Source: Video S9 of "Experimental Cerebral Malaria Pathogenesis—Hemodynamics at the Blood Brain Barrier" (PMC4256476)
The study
The authors use intravital confocal microscopy through a craniotomy to watch blood cells in the small vessels of the brain cortex of living, anaesthetised CBA/CaJ mice. They compare two malaria infections: Plasmodium berghei ANKA, which causes experimental cerebral malaria, and P. yoelii 17XL, which causes very high parasite numbers in the blood (hyperparasitemia) and serves as the control for parasite load. Uninfected mice are also imaged.

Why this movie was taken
It is one of a series in which a single leukocyte type is labelled in each infection. This mouse has P. yoelii 17XL hyperparasitemia (such mice were imaged on day 5, with parasitemia above 50%). CD4+ T cells are surface-labelled by intravenous PE-conjugated anti-CD4, shown in green. Evans blue, also given intravenously, fills the vessel lumen (red); unlabelled blood cells appear dark against it. The vessels of interest are cortical postcapillary venules. Single panel; the printed clock runs from 0 to 79.87 s over 50 frames, about 1.6 s apart on average. Scale bar 20 µm.

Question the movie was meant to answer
Are CD4+ T cells present in these venules during hyperparasitemia, where are they, and how do they behave over time?

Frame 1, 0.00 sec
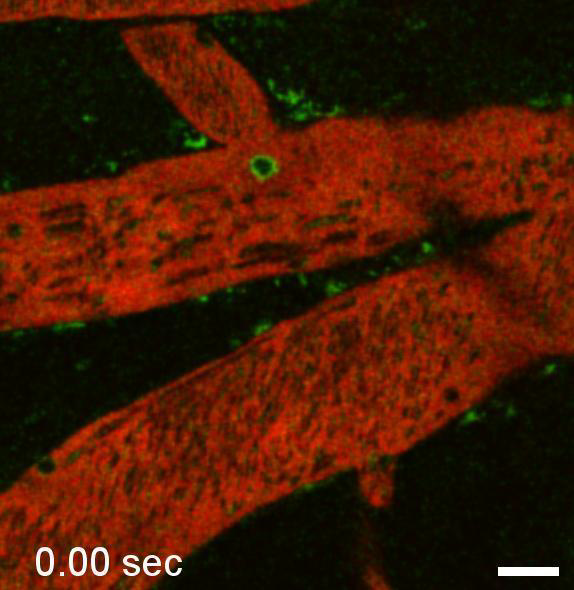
These cortical venules drain capillary blood toward larger veins; tributaries join a wide trunk here, with a narrower branch entering the upper vessel. Their endothelium forms the blood-brain barrier and is also where circulating leukocytes are normally captured, by rolling, then integrin-mediated arrest on adhesion molecules such as VCAM-1 and ICAM-1. The experiment asks whether a very heavy P. yoelii load, without the cerebral syndrome of P. berghei ANKA, brings CD4+ T cells to this wall, and whether they stay.

At the outset the venules are open and perfused. Evans blue, carried largely on albumin, fills each lumen and stops sharply at the wall, so there is no obvious gross leak. Unlabelled blood cells, mostly erythrocytes, appear as dark streaks, as expected when cells move during the scan. One CD4+ T cell, about 9 µm across, lies just inside the upper venule at the branch mouth. Its anti-CD4 ring is clean and round, so it is probably much slower than the streaming erythrocytes, though only later frames can separate rolling from arrest. Irregular anti-CD4 patches flank the vessels outside the lumen; these are not T cell-shaped rings, and may be perivascular macrophages that bound or took up antibody, or autofluorescence.

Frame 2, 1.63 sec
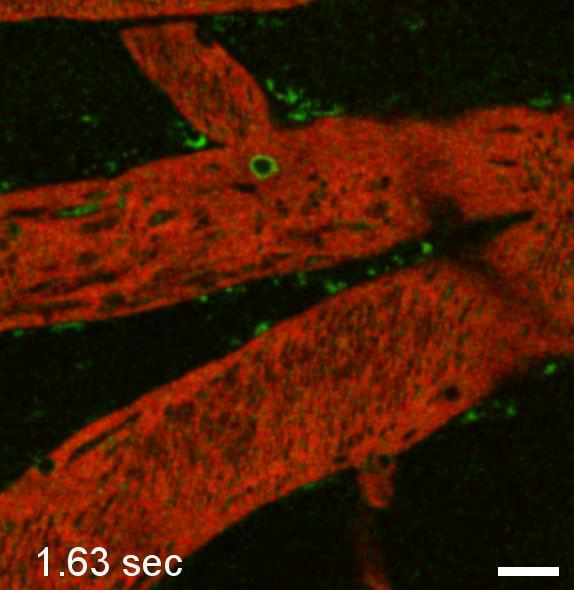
The CD4+ T cell at the branch mouth is holding its place against flow: its ring has moved by less than about 1 µm in 1.6 s, while the erythrocyte streaks around it have been completely replaced. In brain venules of P. berghei ANKA-infected mice, rolling monocytes average roughly 5-30 µm/s (PMC4102563), so a rolling cell should have moved visibly. This favours firm adhesion, probably integrin-mediated, although a brief pause is still possible. Its round shape gives no sign of spreading or crawling.

Other cells also stay put. Small round cells with little or no anti-CD4 signal remain at both edges of the lower venule, in the mouth of its small side branch, and in the upper venule's lumen well away from the confluence. They may be CD4-negative leukocytes, so adhesion is probably not confined to CD4+ T cells.

Upstream or downstream of the adherent T cell (flow direction is not resolved), an elongated anti-CD4-positive streak about 14 µm long has appeared in the upper venule's lumen. It is probably a circulating CD4+ T cell smeared by motion during the scan, though weaker signal in neighbouring dark cells leaves autofluorescence possible. The extravascular patches are unchanged, consistent with resident cells.

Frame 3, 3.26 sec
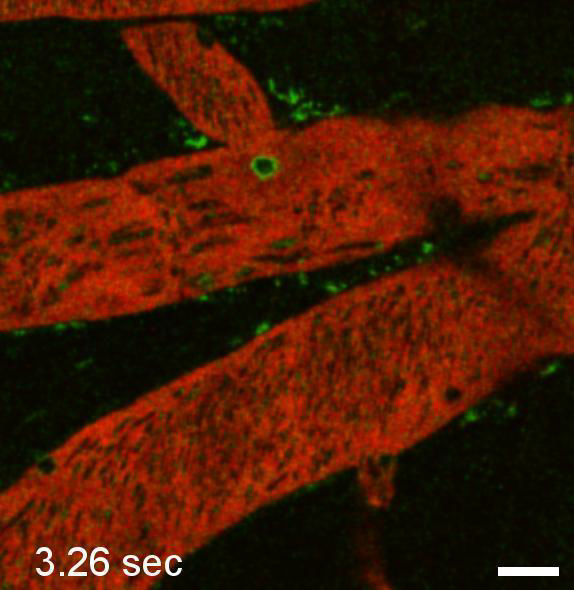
The CD4+ T cell at the branch mouth remains arrested for a second interval. Its ring shifts by only about 0.5 µm, and the extravascular patches shift by a similar amount, so most of that is probably tissue motion rather than rolling. More than 3 s in place while erythrocytes stream past makes a brief pause less likely, and the cell still shows no spreading or crawling. The unlabelled round cells at the lower venule's edges also hold their places.

The bright anti-CD4 streak in the upper lumen has gone, so that cell was carried by the blood and did not attach. Its identity is less certain now: several newly arrived dark cells carry weaker signal in the same channel, which could be low antibody binding or autofluorescence, possibly from parasitised erythrocytes. Erythrocyte patterns have again been replaced in both venules, so the adherent cells are not blocking flow.

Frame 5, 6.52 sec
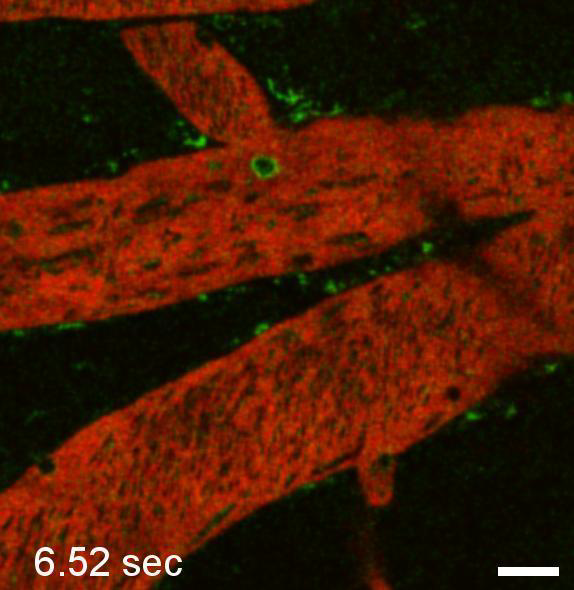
The CD4+ T cell at the branch mouth stays arrested: over another 3.3 s its ring holds position and roundness, giving about 6.5 s in place. Slow rolling would by now probably have shown a net displacement, so stable adhesion is the better reading, although crawling, at micrometres per minute, would still be hard to detect. Evans blue surrounds the whole ring, so the cell probably grips endothelium above or below the optical plane. It lies in a zone with few erythrocyte streaks, perhaps a plasma-rich layer where branch inflow lowers local shear and favours retention.

The unlabelled round cells in the lower venule also stay put, as does a dark body in the mouth of its small side branch. Erythrocyte patterns keep being replaced around them, and no second bright CD4+ ring has lodged, so CD4+ adhesion remains sparse and flow continues in this field.

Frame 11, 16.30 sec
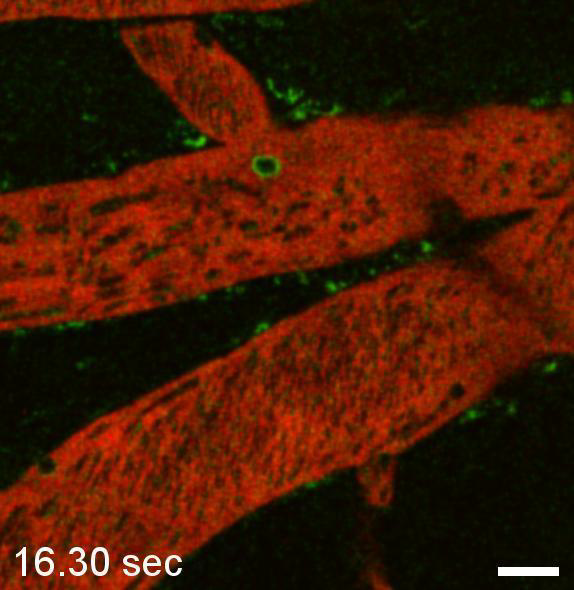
The CD4+ T cell at the branch mouth still holds on after about 16 s, but it is not quite stationary: its ring now lies about 1 µm toward the confluence from where it began, while the tissue has moved by less than 0.2 µm. That is roughly 3-4 µm/min, far below rolling, so slow crawling or shear-driven creep on a held bond is possible, though one micrometre is still a small shift. Its outline varies slightly without sustained flattening, so spreading is not established.

Adhesion remains selective. At 9.78 s a bright anti-CD4 streak passed close to the adherent cell, with a weaker one beside it, and both were gone by 11.41 s. These were probably circulating cells that made no lasting contact, so anti-CD4-positive cells are passing through but few are captured.

The unlabelled round cell nearest the confluence in the lower venule is also moving: it has crept about 1.5 µm toward the confluence in 10 s while nearby extravascular patches held still. At roughly 9 µm/min, this fits a CD4-negative leukocyte crawling on endothelium, although very slow shear-driven creep is possible. Its counterpart farther along the venule stays put. Erythrocytes keep streaming, so flow persists.

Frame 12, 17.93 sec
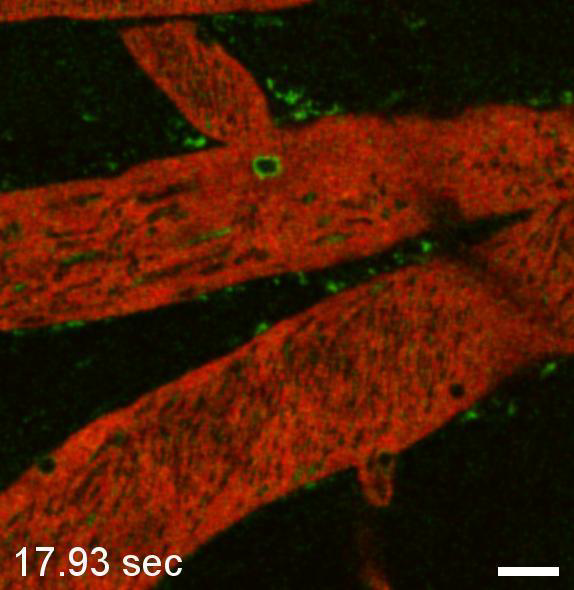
The CD4+ T cell at the branch mouth remains adherent after about 18 s, with no sustained spreading. It has moved too little in 1.6 s to measure and lies, as before, about 1 µm toward the confluence from its starting place. The rounded cells at the lower venule's edges hold their places over this step; 1.6 s is too short to test whether the one nearest the confluence is still creeping.

What changes is the passing traffic. Two weakly anti-CD4-positive streaks, up to roughly 14 µm long, and a shorter one now lie along the upper venule's axis where none of matching shape lay before, so these cells are being carried in the stream. Several dimmer than the adherent ring in one frame are probably not all CD4+ T cells; low antibody binding or autofluorescence, perhaps from parasitised erythrocytes, remains plausible.

The dark round body in the lower venule's side-branch mouth stays at the same spot. Its edge sharpens and blurs as the blood around it changes, but its place has not changed since the start, which favours one attached or lodged cell over a series of passing cells.

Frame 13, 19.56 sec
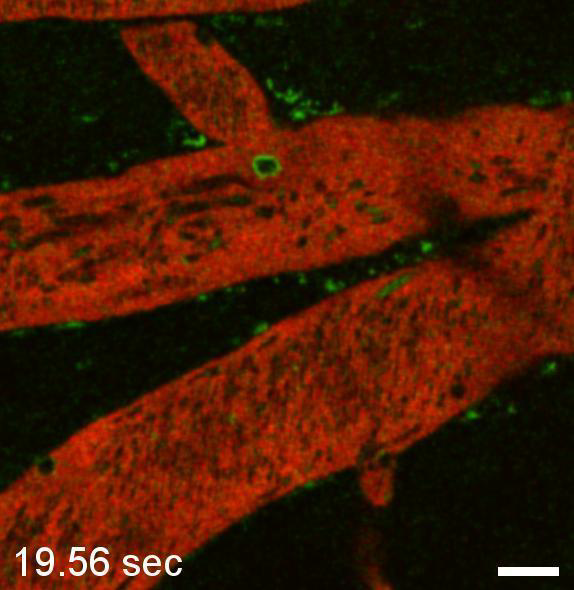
The CD4+ T cell at the branch mouth remains adherent, now for nearly 20 s, still a nearly round ring with no measurable shift over this step. The rounded cells at both edges of the lower venule also hold their places.

Circulating cells keep passing without being captured: the weakly anti-CD4-positive streaks in the upper venule have gone. One about 12-14 µm long now lies in the lower venule, near its wall close to the confluence, so such cells travel in both tributaries. Being near the wall for one frame does not show adhesion; its stretched shape suggests it is moving.

In the upper venule near the confluence, several dark cells now look rounder, and the lower venule looks more granular than streaked. This could reflect a change in flow speed or direction relative to the scan, but one frame cannot establish it, and a moving cell's outline depends on both.

The dark body in the side-branch mouth keeps its position although its outline is less crisp, with other blood cells passing beside it; an attached or lodged cell remains the better reading.

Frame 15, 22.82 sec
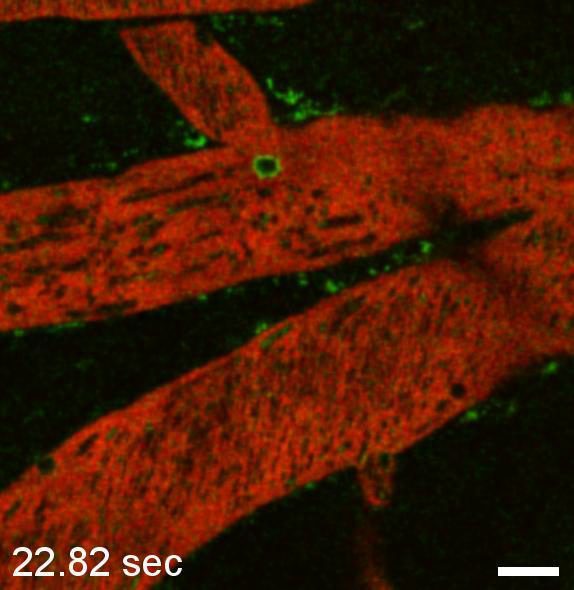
The CD4+ T cell at the branch mouth is still adherent, now for nearly 23 s, with its ring nearly round. It withstands passing flow and has shifted little in this interval, lying a little over 1 µm toward the confluence from its starting place, so any crawling is slow.

Circulating cells still pass uncaptured. The weakly anti-CD4-positive streak near the lower venule's wall was gone by 21.19 s, so it had not adhered. A similar streak now near that wall, farther from the confluence, is probably another passing cell.

In the upper venule, many erythrocytes looked short and rounded at 21.19 s, but several are long streaks again now. Flow speed may be fluctuating, but there is no stasis.

Both rounded cells in the lower venule remain attached. The one farther from the confluence has a faint anti-CD4-channel rim, so calling it CD4-negative may be too strong; low CD4 or autofluorescence are both possible.

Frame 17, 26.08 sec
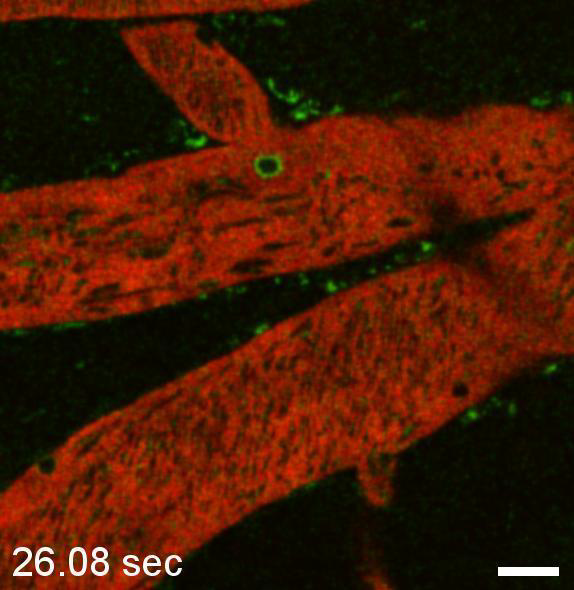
The CD4+ T cell at the branch mouth stays adherent, now for about 26 s, with a nearly round ring. It advances by about 0.4 µm while the tissue barely moves, bringing its total to about 1.5 µm toward the confluence since the start. A steady drift near 3 µm/min is far too slow for rolling and fits slow crawling or shear-driven creep.

The two rounded cells in the lower venule are also still attached. The one nearest the confluence has shifted a further fraction of a micrometre that way, for a total of about 3 µm, so it too is creeping rather than fixed. The other keeps its place and its faint anti-CD4-channel rim.

The weakly anti-CD4-positive streak beside the lower venule's wall was gone by 24.45 s, so that cell passed without adhering, and no new bright ring has lodged.

Erythrocyte patterns are replaced throughout, showing sustained perfusion. Because a moving cell's outline depends on its speed and direction relative to the scan, rounder shapes are weak evidence of slowing.

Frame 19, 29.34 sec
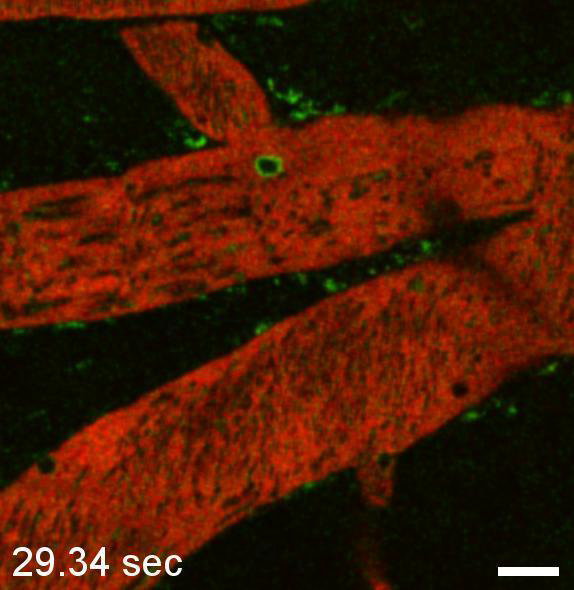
The CD4+ T cell at the branch mouth remains adherent, now for about 29 s. Its ring hardly shifts in this interval and shows no lasting flattening, but it keeps the 1.5 µm it has gained toward the confluence, so its adhesion is holding against flow while still allowing slow movement. There is no sign of exit.

Another anti-CD4-positive streak, about 15-20 µm long, appeared at 27.71 s along the lower venule's inner wall, facing the upper venule, and is now gone. That cell was close enough to the endothelium for capture but passed on, so wall proximity alone is not enough; local adhesion molecules or the T cell's activation state probably matter.

The rounded cell nearest the confluence also pauses, about 3 µm from where it started; its faster early advance has slowed. The other rounded cell holds still. The dark body in the side-branch mouth, with faint anti-CD4-channel signal, is again in exactly the same place, as expected of one attached or lodged cell. Erythrocyte patterns keep being replaced.

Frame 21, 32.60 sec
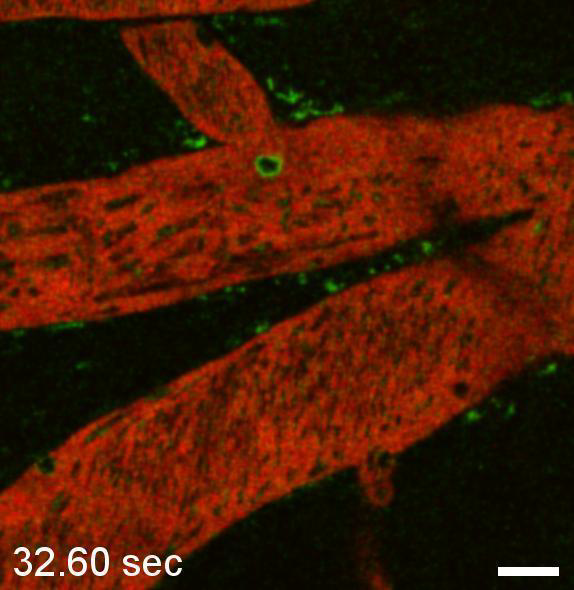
The CD4+ T cell at the branch mouth remains adherent, now for nearly 33 s, its ring nearly round and about 1.6-1.7 µm toward the confluence from its starting place. Adhesion is still holding against flow, with movement too slow to see from one frame to the next and no visible spreading.

The other two attached cells also stay on the wall. The one nearest the confluence shows little advance beyond jitter in this interval, but it has gained more than 3 µm since the start, so slow, uneven creep is the better reading. The one farther away again shows a faint anti-CD4-channel rim, leaving dim CD4 or autofluorescence open.

In the lower venule's side-branch mouth, the dark body keeps the position it has held since the start, favouring one attached or lodged cell. A rounded outline deeper in that branch may be another blood cell, perhaps in slower flow.

Weakly anti-CD4-positive cells crossed both venules at 30.97 s and were gone from those places here. Long, thin dark streaks along the upper venule's inner wall probably record erythrocytes moving with the scan, so near-wall flow continues.

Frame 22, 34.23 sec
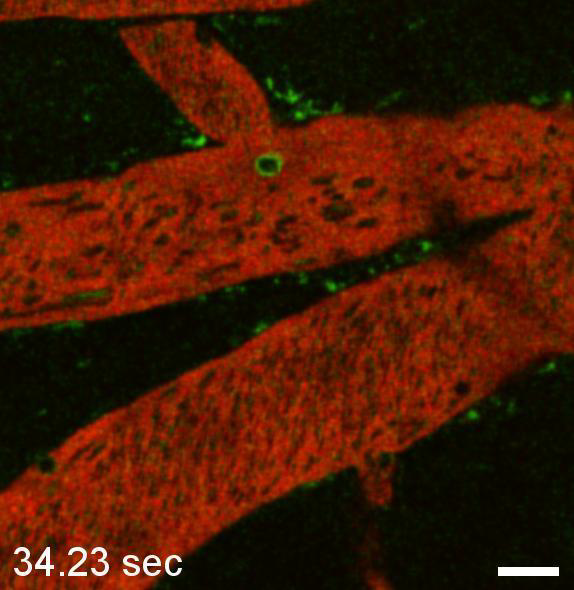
The CD4+ T cell at the branch mouth remains adherent, now for about 34 s, its ring nearly round and with no measurable step since the last frame, so adhesion is holding without visible spreading. The two attached cells in the lower venule also stay on the wall, and the one farther from the confluence still has its faint anti-CD4-channel rim.

Another weakly anti-CD4-positive cell is passing through the upper venule: a streak about 10-15 µm long now lies near its inner wall, away from the confluence, where none lay before. Its stretched shape suggests transport rather than capture.

Several dark cells now lie together in the upper venule between the adherent T cell and the confluence. One about 10 µm wide is large for a single erythrocyte, so it may be an unlabelled leukocyte, overlapping erythrocytes or motion distortion.

In the side branch, the body at the mouth is still in its original place, supporting an attached or lodged cell, while the deeper rounded outline has gone, so that was probably a passing cell.

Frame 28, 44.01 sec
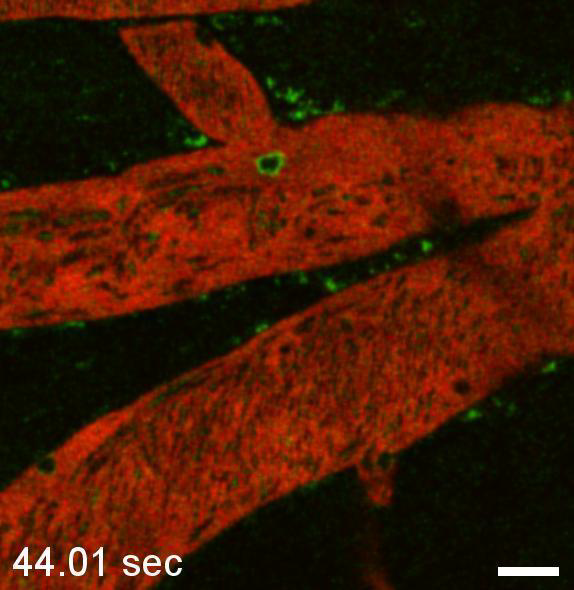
The adherent CD4+ T cell at the branch mouth is now changing shape as it creeps. Its anti-CD4 ring, nearly round at 34.23 s, has become angular, with a flattened side toward the branch and a corner pointing toward the confluence, and this outline recurs over roughly the last 6 s. In the same 10 s the cell has advanced about 0.5 µm, making about 2.3 µm since the start, and the corner points the way it is moving. Actin-driven polarisation with slow crawling is therefore plausible; drag from flow on a tethered cell could also produce both the shape and the shift.

Capture remains rare. A bright anti-CD4 streak crossed the upper venule near the confluence at 40.75 s and was gone by 42.38 s, so that cell passed without arresting.

The two attached cells in the lower venule stay on the wall. The one near the confluence has advanced little in this interval but lies about 4 µm from where it began. The dark body in the side-branch mouth has not moved since the start, favouring an attached or lodged cell; its faint anti-CD4-channel rim does not settle its identity. Erythrocytes still stream through both venules.

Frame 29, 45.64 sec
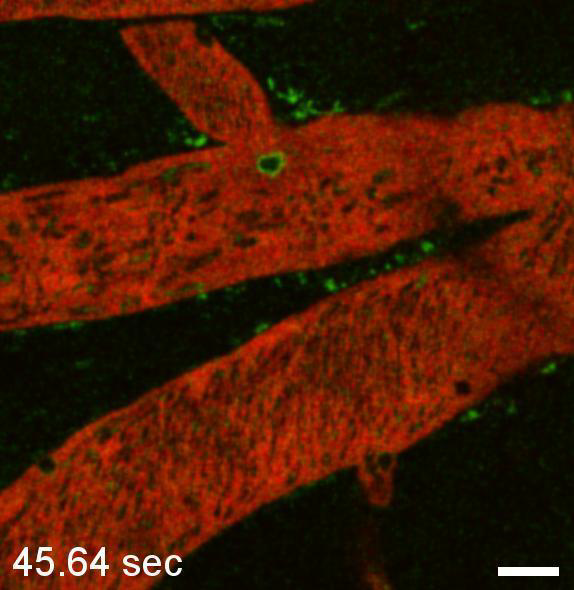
The CD4+ T cell at the branch mouth remains adherent, now for nearly 46 s, with no more than about 0.1 µm of movement in this step. Its anti-CD4 ring is still angular, with blunt corners on the side toward the confluence, so the change from a round outline persists without growing. Polarisation, membrane ruffling, drag from flow or small focal shifts could each contribute.

The other adherent cells also hold: both rounded cells in the lower venule are in place, and the body in the side-branch mouth has not moved since the start, again favouring an attached or lodged cell.

Beside them, traffic continues. A long, weakly anti-CD4-positive streak along the lower venule's inner wall at 44.01 s has gone, so whatever produced it was carried on without lasting adhesion. A similar faint streak now lies along the upper venule's inner wall, probably another passing cell. Erythrocyte patterns have been replaced in both venules, so these few attached cells still leave the vessels perfused.

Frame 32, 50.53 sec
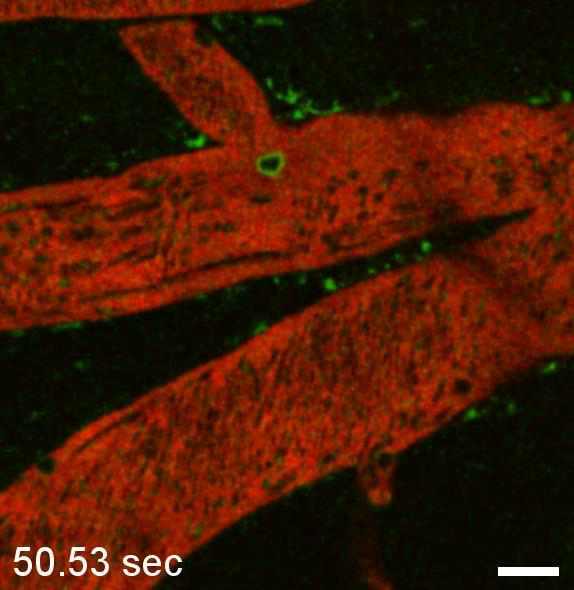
The CD4+ T cell at the branch mouth remains adherent, now for about 50 s, and has advanced only about 0.1 µm in this interval, making about 2.5 µm in all. Its anti-CD4 ring stays angular in every frame, with its long axis now lying close to its line of travel. There is still little elongation, so slight polarisation, passive deformation and a small focal shift all remain possible.

Erythrocytes keep flowing along the upper venule's inner wall: dark lines recur there, one now spanning about 65 µm, far longer than any single blood cell. This is probably a cell moving along with the scan, or several in file. Evans blue separates it from the endothelium, as expected for a plasma layer beside the wall.

Both rounded cells in the lower venule hold position over these few seconds, and the body in the side-branch mouth remains where it was at the start, strengthening the case for a lodged or attached cell. The weakly anti-CD4-positive streak by the upper venule's inner wall was gone by 47.27 s, and no new CD4+ cell has arrested.

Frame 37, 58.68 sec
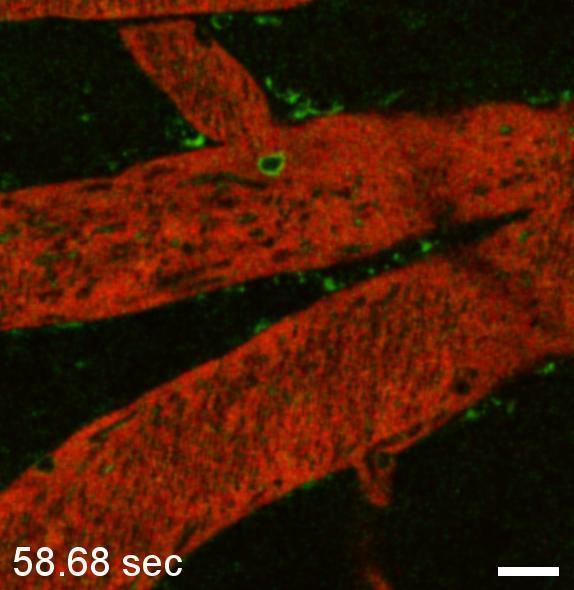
The CD4+ T cell at the branch mouth remains adherent, now for nearly 59 s. It has advanced about 0.4 µm in this interval, making about 2.9 µm toward the confluence since the start, so it keeps moving at about 3 µm/min. Its anti-CD4 ring keeps a flattened, angular outline but does not lengthen, so any polarisation is slight.

The passing traffic briefly increased. At 57.05 s several anti-CD4-positive streaks were present at once, including one about 20-25 µm long near the upper venule's branch-side wall and a bright one just beyond the confluence. All had gone from those places by 58.68 s. Whether these were all T cells is uncertain, but none was retained, so supply alone does not limit capture.

The lower venule's two rounded cells also stay on the wall. Movement at the early 9 µm/min would have carried the one near the confluence about 1.2 µm, yet it hardly advances, so its creep has slowed or paused about 4 µm from its starting place. The faintly rimmed body in the side-branch mouth keeps its place, while Evans blue-filled lumens and renewed erythrocyte patterns show continuing perfusion.

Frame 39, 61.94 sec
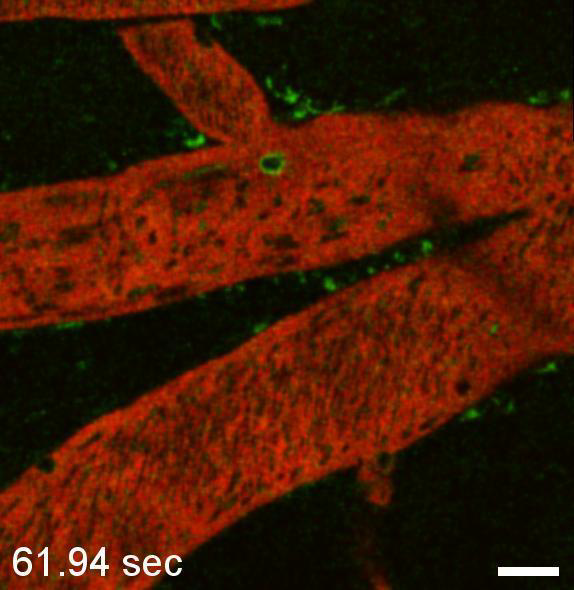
The CD4+ T cell at the branch mouth remains adherent, now for about 62 s. It has gained about 0.2 µm in this interval and about 3.1 µm since the start, all toward the confluence. Its anti-CD4 ring looks rounder again at the end of this interval, so its outline fluctuates while the slow advance continues.

The two rounded cells in the lower venule also remain attached, and the faintly rimmed body in the side-branch mouth keeps its place. A further dark, rounded body indents the lumen of the narrow branch at its wall, near its far end, and has done so since the start. It may be another attached, CD4-low leukocyte, but an endothelial or perivascular cell bulging inward would look similar, and its complete stillness fits either.

A weakly anti-CD4-positive streak about 15 µm long now lies near the upper venule's branch-side wall and is probably a passing cell. Dark-cell patterns were replaced at each frame, so flow continues and no new CD4+ cell has been captured.

